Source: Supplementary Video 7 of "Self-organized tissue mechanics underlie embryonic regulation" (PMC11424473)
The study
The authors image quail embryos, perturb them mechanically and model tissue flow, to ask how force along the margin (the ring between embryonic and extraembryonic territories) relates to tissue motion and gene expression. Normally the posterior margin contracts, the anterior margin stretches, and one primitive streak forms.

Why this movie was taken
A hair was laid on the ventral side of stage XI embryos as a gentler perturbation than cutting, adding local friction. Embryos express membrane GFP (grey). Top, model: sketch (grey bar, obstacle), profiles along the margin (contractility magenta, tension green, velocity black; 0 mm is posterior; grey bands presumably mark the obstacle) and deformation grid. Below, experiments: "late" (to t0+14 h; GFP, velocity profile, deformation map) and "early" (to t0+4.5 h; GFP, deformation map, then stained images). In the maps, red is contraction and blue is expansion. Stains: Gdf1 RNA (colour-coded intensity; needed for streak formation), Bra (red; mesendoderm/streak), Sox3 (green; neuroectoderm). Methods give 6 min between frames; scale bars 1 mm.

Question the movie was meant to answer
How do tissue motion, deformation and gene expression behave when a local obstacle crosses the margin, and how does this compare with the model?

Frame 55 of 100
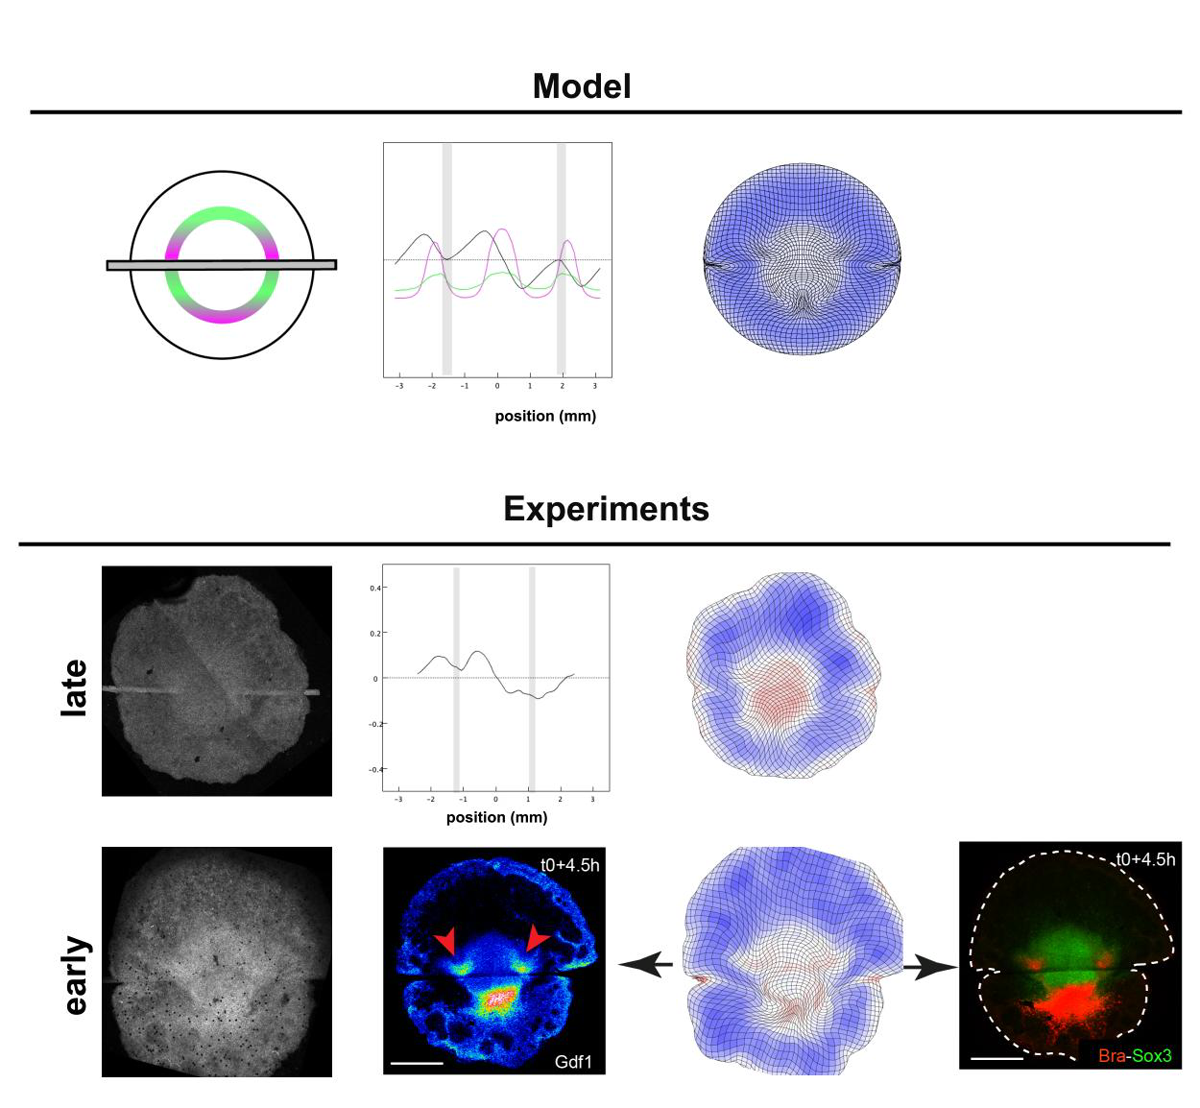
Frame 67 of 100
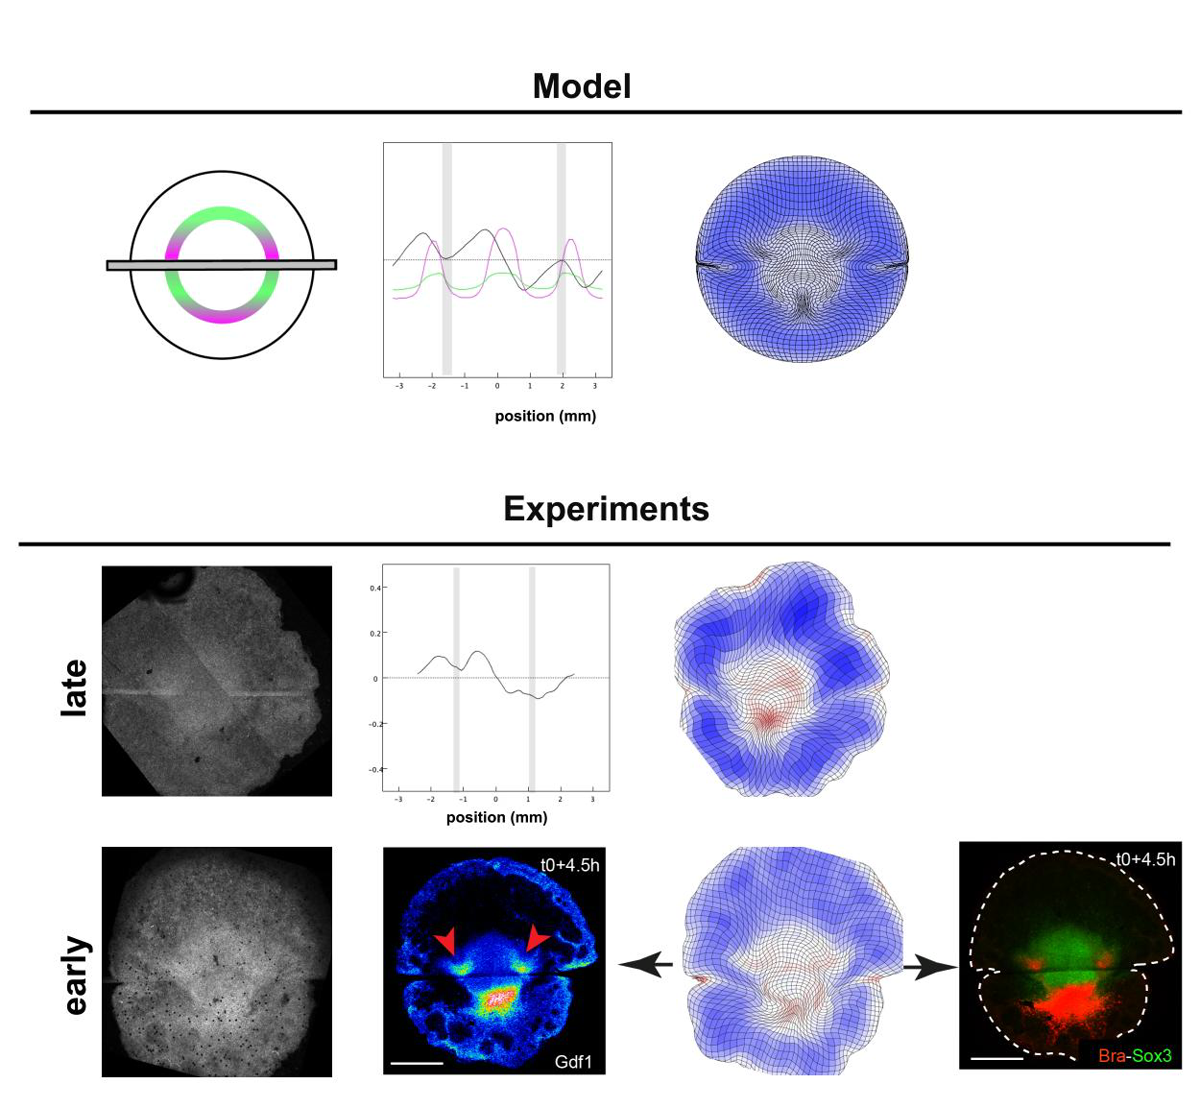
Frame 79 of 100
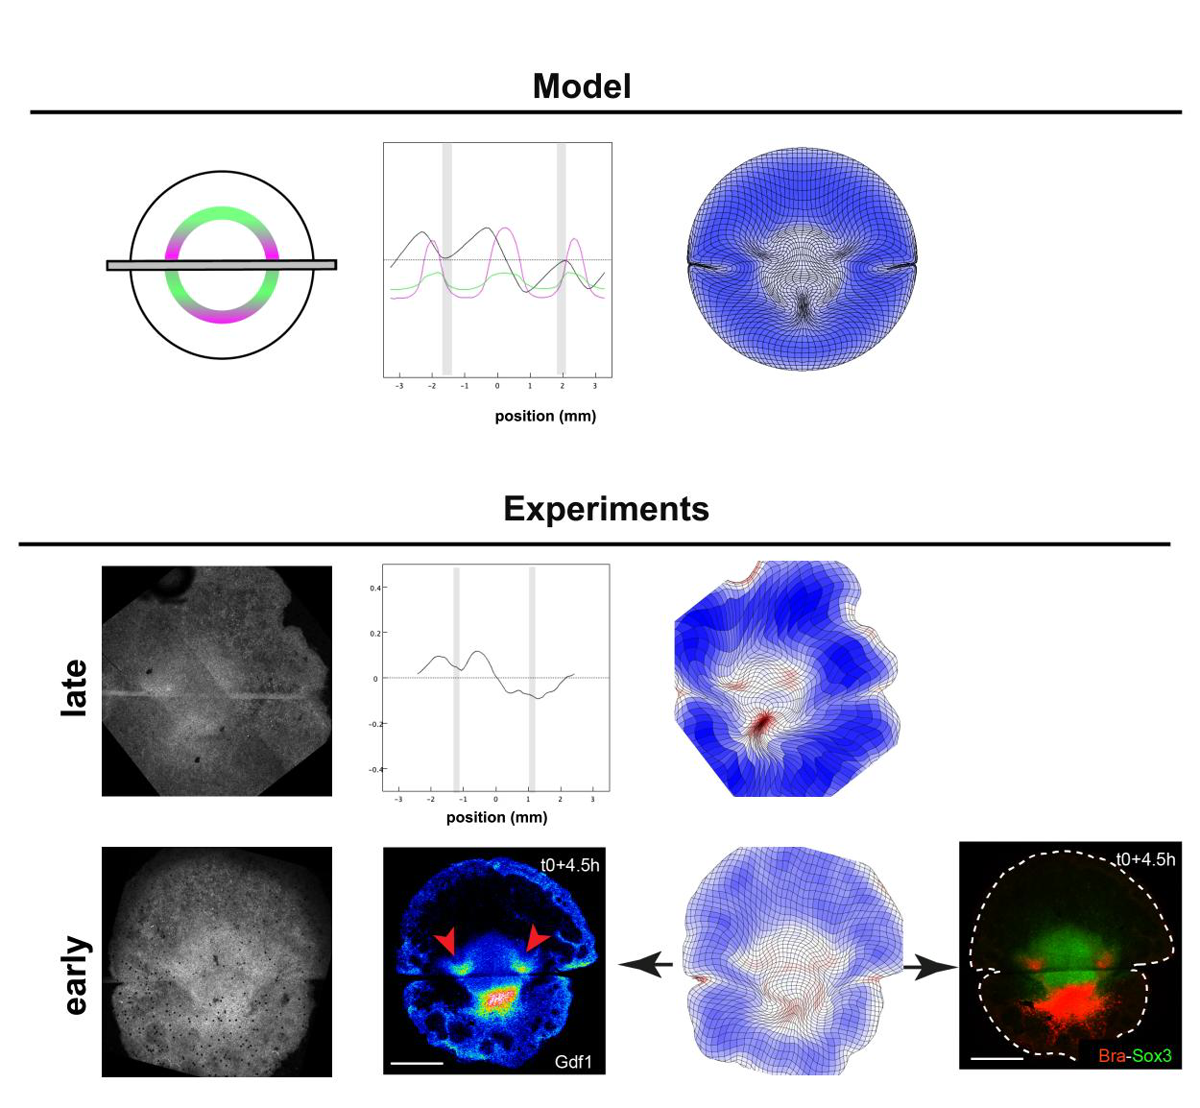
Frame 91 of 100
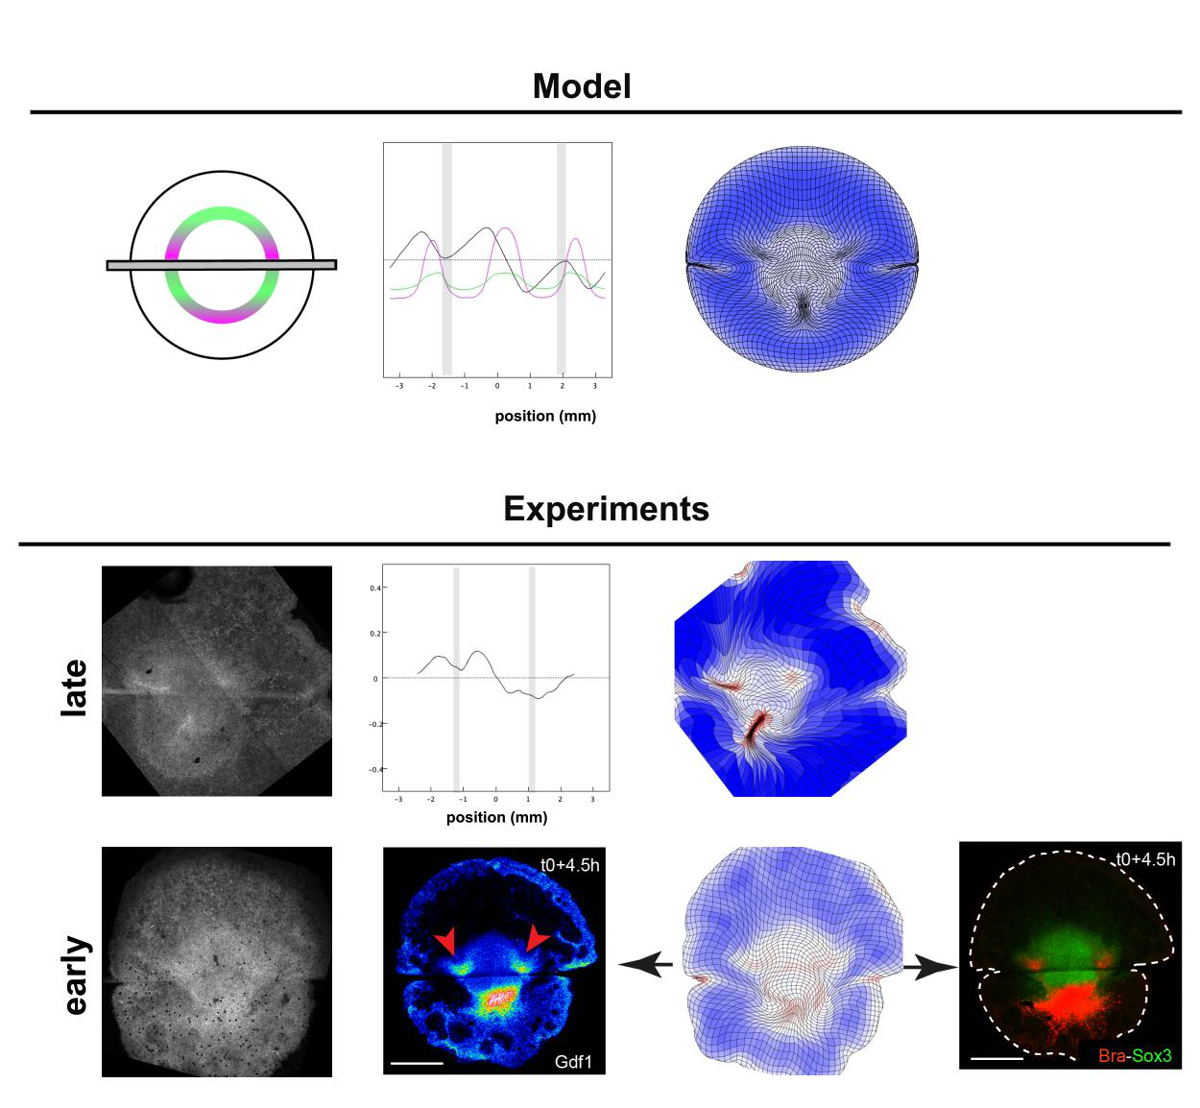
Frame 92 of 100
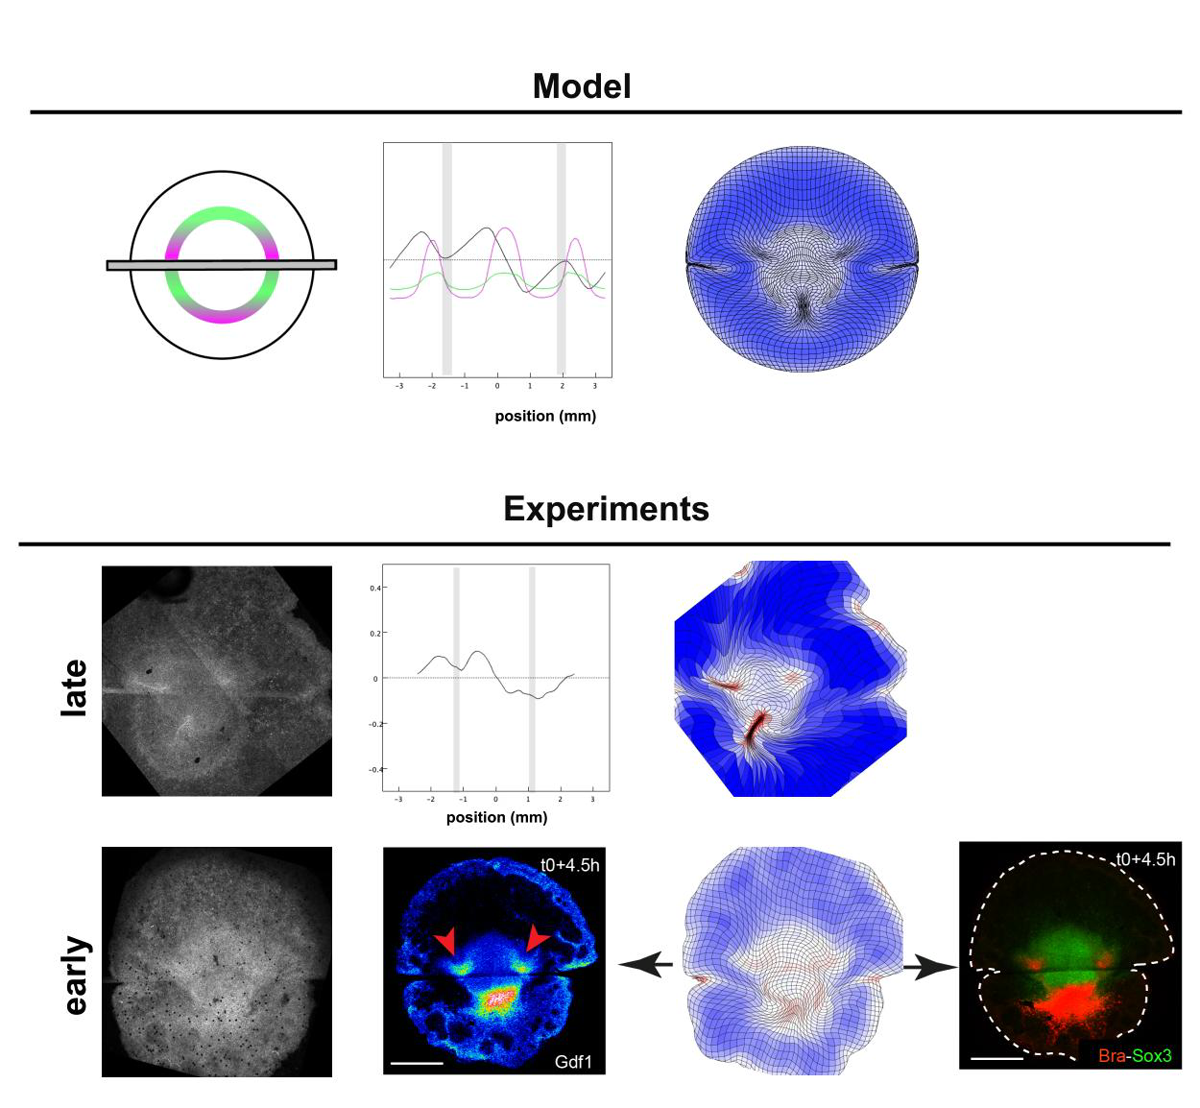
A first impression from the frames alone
The two extra contraction sites swap rank: the flank that contracts second becomes the sharp band, and the first fades. Seen: around frame 67 a weak contracted remnant lies toward one flank anterior to the hair. From about frame 73 a second patch appears on the opposite flank, is about equal by frame 79, then narrows into an inward-pointing band by frames 86-92 while the first patch weakens. The model, under near-symmetric drag, keeps two nearly equal flank sites. Inference: the sites may compete (a local activator with longer-range inhibition through margin tension), or stronger local drag may decide which site matures rather than which starts. The flank that won is probably the one that kept the velocity slow point to frame 45. Uneven hair contact or passive pile-up could also explain it. One embryo only.

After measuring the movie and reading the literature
One extra streak site matures, the other stalls
In one quail embryo with a hair laid across it, the left of two extra contraction sites sharpens into a streak-like band while the right one stalls; the right only looks like an earlier site because the map keeps the mark of an early contraction of the whole central disc.

A hair laid across an early quail embryo makes two extra contraction sites appear just in front of it, one on each flank. The first reader saw the right site first, the left second, then the left become a sharp band while the right faded, and suggested that the sites compete. There is one late embryo, so cause cannot be tested.

Part of this is there. In the displayed map the right red patch shrinks from 416 to 129 pixels between frames 72 and 92, while the left grows from nothing at frame 68 to about 200 and narrows. But the right patch's peak redness stays level, so it erodes at its edges and does not lose the contraction it has built up. The GFP image agrees that a streak-like condensation forms on the left.

The order is the weak point. The map adds up all area change since the hair was placed. Reading its colour along tracked tissue, the right flank and the disc centre redden together until frame 54; later the centre re-expands and the right does not. The right patch is therefore largely a remnant of a contraction shared by the whole disc. The left reddens weakly by frame 58, dips, and climbs from about frame 70. After 10.3 h all nine seeds around the left site contract and none of nine around the right do. Hours after frame 54 are inferred from the playback step.

The paper's own kymograph of this embryo (Fig. 5g) shows the left flank contracting at about 4-6.6 h, pausing, then contracting to the end, with only a mild right phase from about 7.5 h. So in margin rate the left comes first. My own measurements support that early pulse only weakly, one attempt failed to show it, and the late left site is not an extreme point in GFP flow.

What survives is an unequal pair, already plotted in Fig. 5g,h. Uneven drag or an oblique hair could explain it: embryos were oriented by eye, the left site lies closer to the hair, and cut angle biases side in halves. Competition is built into the authors' model, but the two rates are not clearly anticorrelated and the posterior streak strengthens at the same time. A choice of one site from two is known in cut chick halves, and 2 of 5 quail anterior halves without epiboly make one streak.

Verdict: the inequality is real but plotted and ordinary; the swap of order comes from reading a cumulative map as a record of onset.

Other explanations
These concern why the sides differ and can overlap; all are untested.
1) Uneven drag or hair placement (about 45%). For: the left patch lies closer to the hair (Fig. 5h); the left velocity dip is clearer (Fig. 5f). Against: contact force was not measured.
2) Oblique hair relative to the embryo axis, a head start for one flank (about 30%). For: embryos oriented by eye; posterior streak tilted and shifted left; cut angle biases side in anterior halves (ED Fig. 4). Against: axis not independently measured.
3) Competition between flanks through tension (about 20% as a contributor). For: the model has long-range tension inhibition; one-sided obstacles suppress the ectopic site in 5/7 embryos; the right's mild phase weakens as the left strengthens. Against: rates are not clearly anticorrelated (r = -0.23 over 11 windows, -0.16 per frame); the posterior streak strengthens from about 7.8 h, so the timing cannot be assigned to the left site.
4) Passive pile-up or flow error beside a static bright hair (about 10%). For: the site adjoins the hair; the left site is not an extreme point in GFP flow. Against: GFP itself forms a streak-like band there, and flow with the hair masked still converges (9/9 seeds).

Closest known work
Nearest independent: PMC10874436 (opened). In chick anterior halves GDF3/VG1 starts at both corners, then one forms a streak, 'suggesting competition', with a calcium/BMP mechanism. Same: two candidates, one wins. Differs: cut, not hair; gene expression, not strain; no test of whether the later starter wins.
PMC11424473 (source, opened): plots the unequal sites and their timing for this embryo without discussing them.
PMC4371885 (opened): in cut anterior halves cVg1 and the streak arise randomly left or right; Pitx2 knock-down shifts the side. No mechanics.
PMC5694015 (abstract only): BMP4/Vg1 symmetry-breaking model; related in theme only.
Left as new: only that, in one embryo, unequal maturation also occurs under a hair, and that is already plotted in Fig. 5g,h.

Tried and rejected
Grid tracking before frame 54: rejected, frame jumps alias the grid; replaced by reading map colour along GFP-tracked tissue. GFP material-line kymograph: rejected as a margin measure because the circle misses the true margin, but note that it did not show an early left band. Left-right anticorrelation as a test of competition: no clear signal. Rank of each site among 51 disc points: the left is low but not extreme. GFP brightness as a marker of fading: both flanks brighten (left 59 to 116, right 70 to 124), confounded by a brightness seam and the hair. Velocity profile: frozen after frame 45. Bra spot comparison: automatic box included the posterior domain, not used.

